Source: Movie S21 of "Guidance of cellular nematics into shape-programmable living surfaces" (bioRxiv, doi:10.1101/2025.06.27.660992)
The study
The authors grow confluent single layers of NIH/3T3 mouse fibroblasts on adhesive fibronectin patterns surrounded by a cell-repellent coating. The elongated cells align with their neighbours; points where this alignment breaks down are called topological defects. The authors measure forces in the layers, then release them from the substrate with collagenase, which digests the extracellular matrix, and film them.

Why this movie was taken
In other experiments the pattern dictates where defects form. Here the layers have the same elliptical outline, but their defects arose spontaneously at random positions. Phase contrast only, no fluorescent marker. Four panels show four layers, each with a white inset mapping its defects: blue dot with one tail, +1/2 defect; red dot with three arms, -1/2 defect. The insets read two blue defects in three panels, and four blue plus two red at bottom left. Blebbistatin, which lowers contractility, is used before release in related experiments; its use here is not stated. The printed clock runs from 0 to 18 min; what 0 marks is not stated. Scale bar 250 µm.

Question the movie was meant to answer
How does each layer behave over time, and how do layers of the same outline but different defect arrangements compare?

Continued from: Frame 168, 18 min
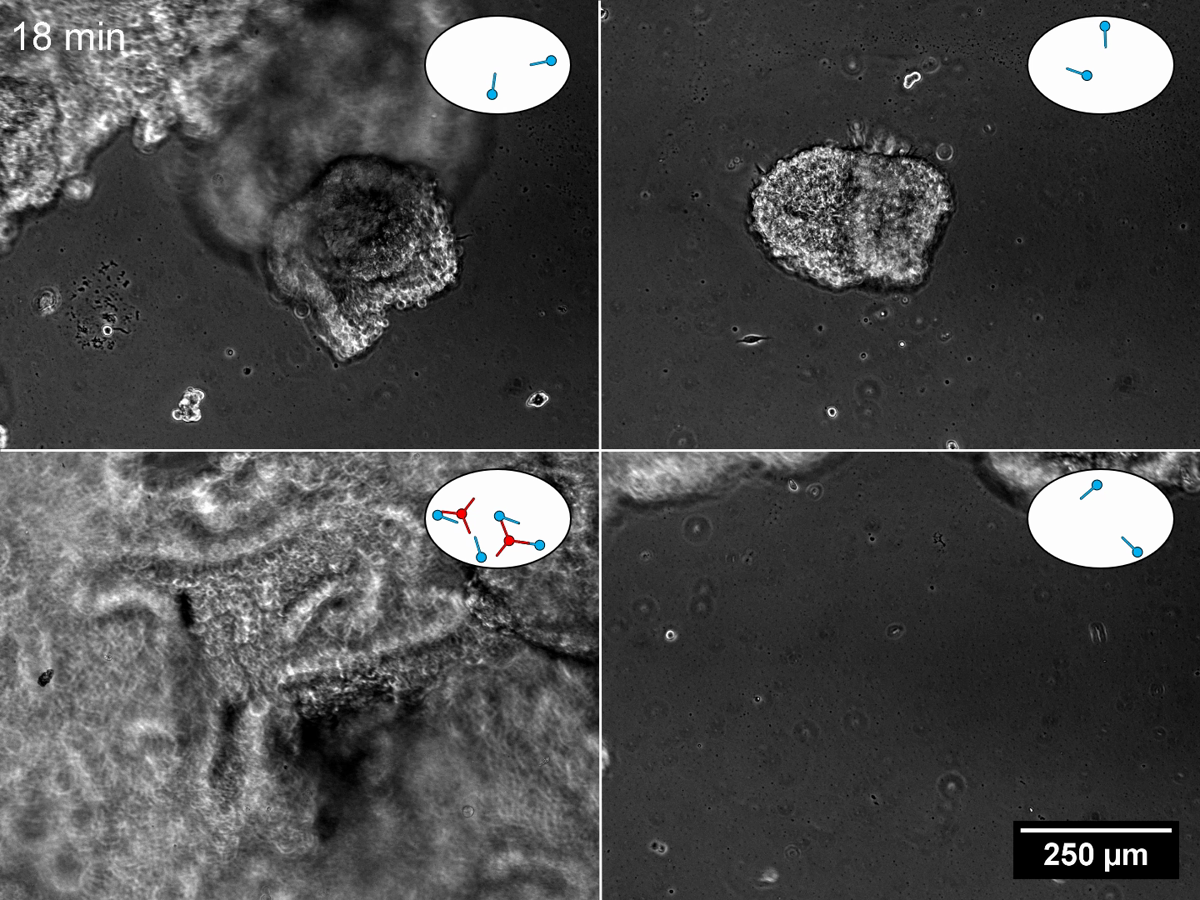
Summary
The fibroblast layers act as prestressed sheets: in fibroblasts generally, actomyosin pulls along each cell's long axis, and substrate adhesions balance that pull until collagenase cuts them away. At 0 min all four layers are spread and aligned. Within about a minute each loses nearly half its projected area without tearing, so stored tension is probably unloading. From 3 to 10 min, margins thicken and bending overtakes shrinkage. By 7 min the projected areas are 22–28% of the original, partly because tissue folds or curls. From 12 to 15 min shapes nearly settle, as if residual contraction meets compressed tissue. From 15 min, other freed tissues swing to and fro in moving fluid. The lower-right sheet starts to slip at 15 min and is carried off at 16 min, the six-defect sheet probably at 17 min; the upper-left sheet slips slightly at 18 min.

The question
The movie answers this partly. It clearly shows that the same outline does not fix the final shape (0, 7 and 14 min). The upper-left sheet becomes a thick-rimmed disc with a protruding corner, the upper-right sheet folds one end against its body, and the lower-right sheet becomes heart-shaped. The six-defect sheet stays larger (26% of its starting area at 14 min, against 19–21% for the others), with a waist, a small arched fold at one end and a curled lower margin.

Defects may guide this: arched folds formed near a +1/2 defect in the upper-right and six-defect sheets, and the heart's dip lies near a mapped one. In related work, freed fibroblast sheets shrink more along the cells than across them, so alignment could set local strain, but liquid moving over floppy sheets can also fold their corners (PMC13274700). Here there is one layer per arrangement, cells cannot be traced through folds, and detachment was uneven. Defect control is plausible, not shown. Frames after 15 min mostly show drift.

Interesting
Folding outlasts shrinkage. In the upper-right sheet, a crescent of tissue beyond the fold slips behind it at 5–10 min, and the doubled zone still widens at 10–12 min while the body's far end stays put. Active bending, with unequal contraction or matrix between the sheet's two faces, could drive it. Passive relaxation could too, since related sheets still shrink when drugs disturb actin remodelling or Rho kinase (PMC13274700). Confidence is moderate. Test: add blebbistatin after the first recoil and image the folds in three dimensions, with myosin and fibronectin labelled.

Late-releasing sites leave marks. One end of the six-defect sheet is drawn to a point, then lets go and leaves a dark remnant, and the upper-left sheet's receding lower flank uncovers a speckled patch (both 0 min, then lasting). These could be torn adhesions, cell fragments or undigested matrix, and such sites could bias the shape. Confidence is low to moderate. Test: stain for fibronectin, paxillin and membrane, and vary collagenase dose.

Sheets stay coherent through large contraction and later contact, and the drifting tissues are also ridged (15–18 min). Cell contacts may carry the load once matrix is digested, though residual matrix could suffice. Confidence is high for coherence, low for its cause. Test: compare cadherin depletion or calcium chelation with longer digestion.

